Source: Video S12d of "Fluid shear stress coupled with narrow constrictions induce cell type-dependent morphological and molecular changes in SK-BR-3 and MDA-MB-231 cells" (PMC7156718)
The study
The authors drive single human breast cancer cells of two lines, epithelial-like SK-BR-3 and mesenchymal-like MDA-MB-231, through microfluidic channels that serve as a minimal model of the blood microcirculation, and examine how flow and narrow passages affect them.

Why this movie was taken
It is one of a set showing MDA-MB-231 cells in different channel designs at an applied pressure of 10 kPa. This one is the "Confined – Type 3" design: a channel 420 µm long and 15 µm high, with five constrictions, each 60 µm long and 6 µm wide at the narrowest, separated by chambers 20 µm long and 26 µm wide. Suspended cells are about 15 µm across. The channel walls have a non-adhesive coating and the device is kept at 37 °C. Brightfield, no fluorescent marker; single panel. The legend gives acquisition at 100 frames per second; the printed clock runs from 0.00 to 82.50 s, so the file does not appear to show every acquired frame. Scale bar 20 µm.

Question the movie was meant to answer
How does a cell's position and shape change over time in a channel with this constriction geometry?

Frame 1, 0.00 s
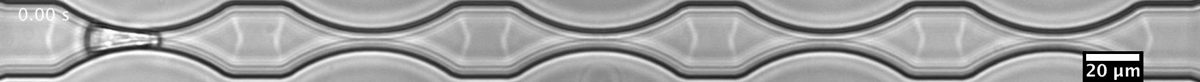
A single MDA-MB-231 cell is wedged in the first of five constrictions, being pushed by pressure through a passage narrower than itself, much as a circulating tumour cell meets a capillary. The parts that matter mechanically are the plasma membrane with its folded reserve, the contractile actomyosin cortex beneath it, the viscous cytoplasm, and the nucleus, usually the largest and stiffest body in the cell. Because the wall coating prevents adhesion, the cell cannot crawl by gripping. The 10 kPa pressure must drive it, while cortical tension, internal viscosity, nuclear stiffness and wall friction hold it back. The repeated throats and short chambers test how fast the cell deforms, how far it recovers between squeezes, and whether later passages become easier.

The cell is already strongly deformed. It has tapered to fit the converging walls and stretches to roughly 28 µm by the scale bar, against about 15 µm across in suspension. Its broad rear, about 9 µm wide, still sits in the funnel, while a narrow leading end has already passed the neck by about 6 µm. Its midpoint is still about 8 µm short, so most of the cell has yet to be squeezed through. The cell appears to seal the passage, so much of the pressure drop probably falls across it. Without a label the nucleus cannot be identified; it may lie in the wider rear, where it would limit entry.

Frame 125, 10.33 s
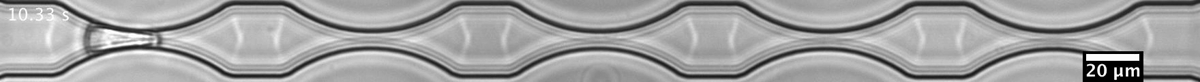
The cell is stalled: for about 10 s its leading end stays just past the narrowest point of the first throat and its rear stays in the funnel, with no measurable advance or change in length. The granular interior looks different at times, but the channel walls change with it, so this is a shift of focus and not cytoplasmic flow.

A purely viscous body under a sustained net push should keep creeping, so the forces on this cell are probably close to balance, with cortex, nucleus and wall friction resisting. The leading cap has already cleared the neck, so the hold more likely lies in the bulkier body behind it than in bending the cap. Cortical tension alone seems too weak: at a tension of about 1 mN/m, an assumed value, the difference in curvature between the two ends would hold only around 0.1 kPa. Either a jammed nucleus and friction carry much more, or the cell feels far less than 10 kPa, because full pressure has not yet been applied or is lost elsewhere. My earlier suggestion that much of the pressure drop falls across the cell is therefore uncertain. The cell also shows no blebs or visible rupture.

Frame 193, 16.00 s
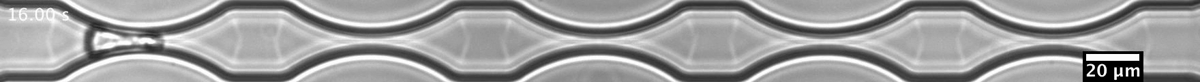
The cell has probably begun to creep, though extremely slowly. When the same focal plane is compared, its front, its rear and the granules between them have all moved forward by about 0.3 to 0.5 µm since 10.33 s, after no measurable advance before that. The larger jump of the front at the last moment, about 1 µm, coincides with a focus shift that also thickens the wall outlines, so it is not extra movement, and the changed granular texture has the same cause.

The average rate, somewhat above 0.05 µm/s, is close to what this movie can resolve. Because both ends and the interior shift together, the whole body is edging forward and the tip alone is not filling. That favours a high resistance acting on the bulkier body, such as wall friction or a slowly yielding nucleus, or a low net push, over a perfect balance of forces. The cell does not recoil into the funnel either, so friction, some remaining push, or relaxed internal stress probably holds what it gains.

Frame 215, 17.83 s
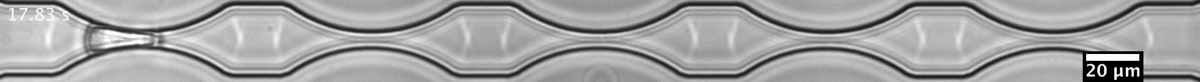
The cell is still held in the first constriction. Its rear stays in the funnel and its leading end stays just past the neck. These 1.8 s add less than 0.1 µm, so almost 18 s of loading have moved it by only about 0.3 to 0.5 µm. The roughly 1 µm jump of the front at 16 s does not last: the front edge shifts back and forth with focus and returns to nearly the same place in matching focal planes.

At the current focus the front shows two closely spaced edges, with a narrow clear band between them. The throat is 15 µm high but only about 6 µm wide, so the cell there is probably a tall slab with a curved front, and different planes would catch its edge at different positions. A small organelle-poor cap or bleb is possible, but a single focal plane cannot establish it.

So slow a movement fits creep against a very high resistance, or under a low net push, better than a true standstill. It does not separate nuclear jamming from wall friction or low driving pressure.

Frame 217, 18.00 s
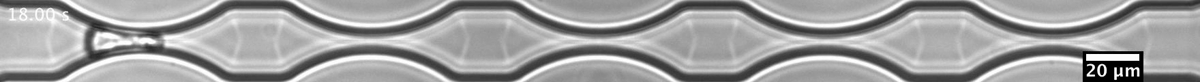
The cell remains held in the first constriction, with its rear still in the funnel and its leading end still just past the neck, so these 0.17 s bring no measurable passage. Its outline looks thicker and its interior more contrasted, but the walls of the empty chamber ahead change just as much, so this is a focus shift and not a cortical or cytoplasmic response.

The two front edges I described at 17.83 s now merge into one broad dark edge at the same position. That favours a tall cell front seen at different depths over a newly formed bleb, although a small static cap cannot be excluded. The balance between push and resistance therefore appears unchanged, and the frame does not show whether the nucleus, wall friction or a low driving pressure sets it.

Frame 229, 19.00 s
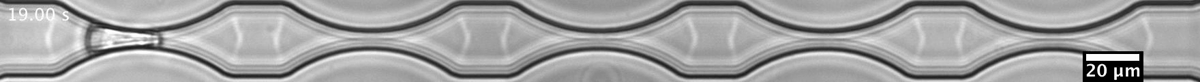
The cell is still lodged in the first constriction. Over this further second its rear stays in the funnel and its front stays just past the neck, with no resolvable advance or recoil. Its apparent thickening and thinning repeats in step with the channel walls, so focus rather than cortical contraction accounts for it.

The useful addition is inside the cell. Whenever the same focal plane returns, the granules near the front reappear in nearly the same arrangement, so there is no visible streaming of organelles toward the tip. The cytoplasm is therefore not measurably pouring forward behind a stationary membrane. Over the longer wait the granules have edged forward by about the same few tenths of a micrometre as the two ends, so the contents move as one body with the cell. That fits a crowded interior held by its cytoskeleton and carried along in slow creep. At that rate one second adds too little to see. Whether the nucleus, wall friction or weak driving pressure sets the rate remains open.

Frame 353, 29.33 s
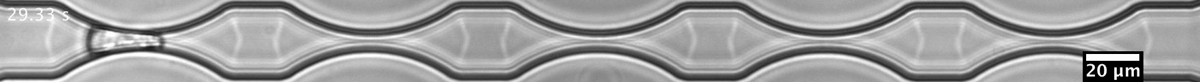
The cell keeps creeping through the first constriction, too slowly for the eye. In matching focal planes, its rear has advanced about 0.4 µm and its front about 0.6 µm over these 10 s, or roughly 0.04 to 0.06 µm/s, bringing the total since the start close to 1 µm. The granules recur in nearly the same arrangement and move forward with the two ends, which extends the earlier evidence against cytoplasmic streaming. Its length is still about 28 µm.

The duration now matters. In other cells cortical actin typically turns over within a few tens of seconds (PMC6080608), so a cortex under sustained load should be able to remodel and let the cell flow over this time. A slow yielding of about that age is what the cell shows, so cortical relaxation is a reasonable contributor. Even so, the flow is very slow, and weak net push, wall friction or a wedged, more elastic nucleus could each be what limits it. No blebbing or recoil is visible.

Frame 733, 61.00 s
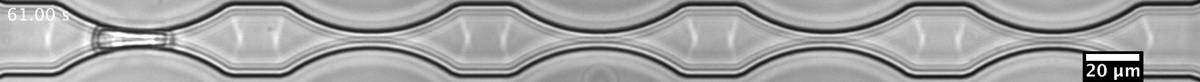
The cell is yielding faster: it is now clearly creeping forward through the first constriction, although it is not yet free. Between 29.33 and 61 s its front advances about 4 µm to 10 or 11 µm past the neck, and its rear follows by nearly 3 µm into a narrower part of the funnel. The cell therefore lengthens by about 1 µm, and its midpoint is still some 4 µm short of the neck. Matching focal planes give the same displacements, so the paired outlines seen here do not explain them.

The movement speeds up, from a few hundredths of a micrometre per second near 30 s to roughly 0.15 µm/s by 60 s. Slow viscoelastic creep fits this better than a static balance. Cortical turnover probably lets the cell flow gradually, while wall friction or a slowly deforming nucleus limits the rate. As the rear narrows and more volume passes the neck, resistance should fall, which would explain the acceleration, though a slowly rising driving pressure would look the same. The granules travel forward between the two ends and their pattern is partly altered, as expected if the contents stretch with the cell. The streaked interior does not identify the nucleus.

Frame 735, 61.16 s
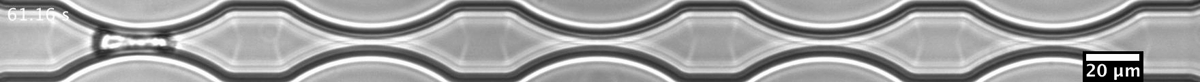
The cell is still part-way through the first constriction, with no resolvable passage in these 0.16 s. At its recent creep rate, about 0.15 µm/s, it would move only 0.02 to 0.03 µm, so the unchanged position is compatible with slow creep and rules out only a sudden release.

The front still lies roughly 10 µm past the neck and the rear is still in the funnel, although the focal plane has changed strongly, as the thickened walls of the empty chambers show. Because the forward position holds in a second plane, it is less likely that the advance since 29 s was a focus effect.

The interior now looks beaded where it looked streaked, which reflects the same focus change and not reorganising organelles or cytoskeleton. Neither pattern identifies the nucleus, so whether nuclear deformation, cortical relaxation or wall friction sets the creep rate remains unresolved.

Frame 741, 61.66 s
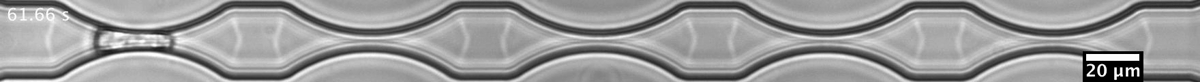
The cell stays lodged across the first neck, and these 0.5 s bring no resolvable passage. At its recent creep rate it would have moved less than 0.1 µm, so slow creep could still be continuing. Its rear remains in the funnel and its front about 10 µm past the neck. Over the last fraction of a second, at nearly constant focus, the granules hold the same arrangement, so there is still no visible streaming; the earlier beaded look was a focus effect.

The cell's size offers a possible reason for the slow progress. An outline about 28 µm long and 6 to 7 µm wide would need a volume near 2,700 µm³ to fill the 15 µm height, whereas a typical 15 µm sphere holds about 1,800 µm³. Fluid may therefore leak past it through gaps above, below or at the corners, reducing the pressure drop across it. The opposite reading is just as possible: this cell may simply be larger, about 17 µm across in suspension, in which case it would seal the throat and be harder to squeeze. Its height is not visible, so both are guesses.

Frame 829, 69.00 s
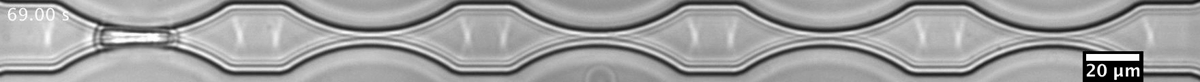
The cell keeps creeping through the first neck: in these 7.3 s its rear and granules advance about 1 µm and its front about 1.2 µm. Its front now lies nearly 12 µm past the neck and its midpoint is less than 3 µm short of it. The rate, about 0.15 µm/s, is close to what it had reached by 61 s, so the creep is steady and there is no sign yet of a sudden release. In matching focal planes the granules keep nearly the same arrangement and travel forward with the cell, so the cytoplasm is carried along as one body and does not stream toward the tip.

At 69 s the rear splits into two edges about 2 to 3 µm apart, and the front shows a double edge too. Focus has shifted at the same moment, so this is probably a curved, tall cell end seen at different depths. Parts of the rear could instead be lagging under wall friction, but a single plane cannot show that. No bleb or recoil is evident, and the limiting structure remains unidentified.

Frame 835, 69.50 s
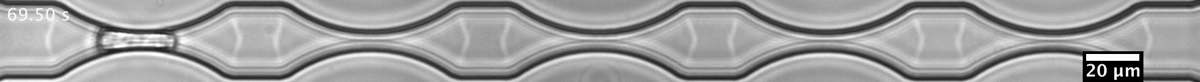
The cell remains lodged across the first neck, and this half second brings no resolvable passage. At its recent creep rate, about 0.15 µm/s, it would advance less than 0.1 µm, so slow viscoelastic creep may still be continuing, but a sudden release did not occur.

The interval does help with the two rear edges I described at 69.00 s. They draw together, separate and draw together again within half a second, in step with the focus of the channel walls, while the rear as a whole stays in the funnel. Membrane or cortex lagging under wall friction would be unlikely to retract and re-form that quickly, so a tall, curved cell end seen at different depths is now the better reading. The double edge at the front behaves in the same way. The changing granular pattern follows focus as well, giving no evidence of cytoplasmic streaming and no view of the nucleus.

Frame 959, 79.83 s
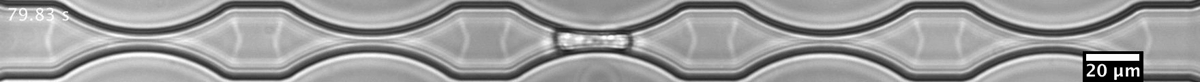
The cell has escaped the first constriction and now moves in rapid jumps separated by holds. From 69.5 to 74.66 s it crept a further 0.6 to 0.8 µm, bringing its midpoint within 2 µm of the neck. By 74.83 s it was already wedged in the second funnel, midpoint about 7 µm short. It waited there about 1 s, jumped some 9 µm to just beyond the neck by 76.00 s and crept about 1 µm more. By 77.33 s it sat in the third funnel, by 77.83 s it had jumped 5 to 6 µm, and it has since held with its midpoint about 2 µm short.

Each entry repeats the first pose: a broad rear, a narrow tip and a length of 27 to 28 µm, after nearly 29 µm at the first release. The rear re-expanded within about 0.2 s, so part of the deformation is probably elastic.

The second passage took about 2.4 s, against nearly 75 s. The cortex or nucleus may still have been softened by the first, or driving pressure may have risen. Release does not come at a fixed midpoint position: the first came just short of the neck, while in the second the cell stayed over 1 s with its midpoint 2 to 3 µm past it. A purely geometric release, in which cortical tension helps once the midpoint is through, is therefore too simple; stick-slip friction or fluctuating pressure could cause the jumps. No blebs are visible, and lasting wall adhesion looks unlikely.

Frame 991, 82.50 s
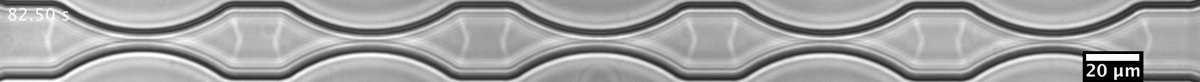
The cell now completes its run: after its hold in the third constriction it releases, passes the fourth and leaves the field. Until 81.83 s it advances by less than about 0.5 µm, its granules barely rearranged. By 82.00 s it lies in the fourth throat, more than 90 µm on. It creeps about 1 µm further there by 82.33 s, and by 82.50 s it has gone, so it presumably cleared the fifth unseen.

In the fourth throat its midpoint is already about 4 µm past the neck and its front is wider than its rear, the shape in which cortical tension should aid exit. It stays there at least 0.3 s, yet it left the third throat with its midpoint still almost 2 µm short. Midpoint position alone therefore does not decide release.

The passages lasted nearly 75 s, about 2.4 s, about 4.5 s, then under 0.7 s, so the decline is not smooth. Moving from throat to throat in under 0.2 s probably leaves cortex and nucleus little time to recover fully. In HL60 cells that had recovered completely, an earlier constriction did not speed the next passage (PMC4778142), so incomplete recovery is a plausible cause here. Rising pressure remains an alternative, and the nucleus's role is unresolved. No rupture was visible.

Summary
Pressure pushes a suspended MDA-MB-231 cell, unable to grip the coated walls, through throats narrower than itself. Cortex, cytoplasm, nucleus and wall friction can resist, but none is separately visible here. The cell starts wedged in the first constriction, broad rear in the funnel and front about 6 µm past the neck. It does not measurably move for 10 s, then creeps: about 1 µm by 30 s, and by 61.00 s a further 4 µm at the front and nearly 3 µm at the rear, turning a wedge into a more even slab. Creep continued at about 0.15 µm/s to 74.66 s, when the midpoint came within 2 µm of the neck. Then the cell released. It was wedged in the second funnel at 74.83 s and jumped forward to span that neck at 76.00 s. It was in the third funnel at 77.33 s, jumped deeper by 77.83 s and held until 81.83 s. It lay in the fourth throat at 82.00 s and was gone by 82.50 s. This fits accelerating viscoelastic creep followed by sudden release, although a changing driving pressure could produce similar timing. No blebs or rupture were visible.

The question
The movie answers this partly. Position is clear: the cell advances in steps, spending nearly 75 s in the first constriction, about 2.4 s in the second, about 4.5 s in the third and under 0.7 s in the fourth. The frames at 0.00, 29.33, 61.00 and 69.00 s show the slow creep; those from 74.83 to 82.33 s show rapid transit. Shape is less complete. During the first passage the rear narrows and the cell lengthens by 1 to 1.5 µm, to about 29 µm. On entering the second and third throats it is tapered again and 27 to 28 µm long, as at the start, so its outline recovers at least partly within about 0.2 s. Its shape inside the chambers is not seen, and the fifth passage is unseen. One cell cannot represent the line.

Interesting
First, the cell jumps 5 to 9 µm inside the second and third throats after waiting in their funnels, and it releases with its midpoint anywhere from 2 µm short of the neck to over 3 µm past it. Cortical tension may aid exit once the front is the wider end, but position alone does not set release; stick-slip friction or pressure fluctuation may. I am confident of the jumps but not of their cause. Record pressure at the channel, image faster, and weaken myosin with blebbistatin.

Second, later passages were much shorter, though not steadily so. In the same study's Type 2 channel, another MDA-MB-231 cell at the same pressure also spent over 1.3 s in the first throat and under 0.1 s in each later one. Moving between throats in under 0.2 s may leave cortex or nucleus partly yielded, a short mechanical memory; HL60 cells that had recovered fully showed no such gain (PMC4778142). My confidence is moderate for the pattern and low for the cause. Lengthen the chambers to allow recovery.

Third, the cell crept only about 1 µm in 30 s, a time in which cortical actin typically turns over in other cells (PMC6080608), then several times faster, with its granules carried along and not streaming. A slowly yielding nucleus, wall friction or fluid leaking past the cell could set this rate. I am confident of the slowness but not of its cause. Label DNA and actin, alter lamin A/C, and track beads in the fluid.

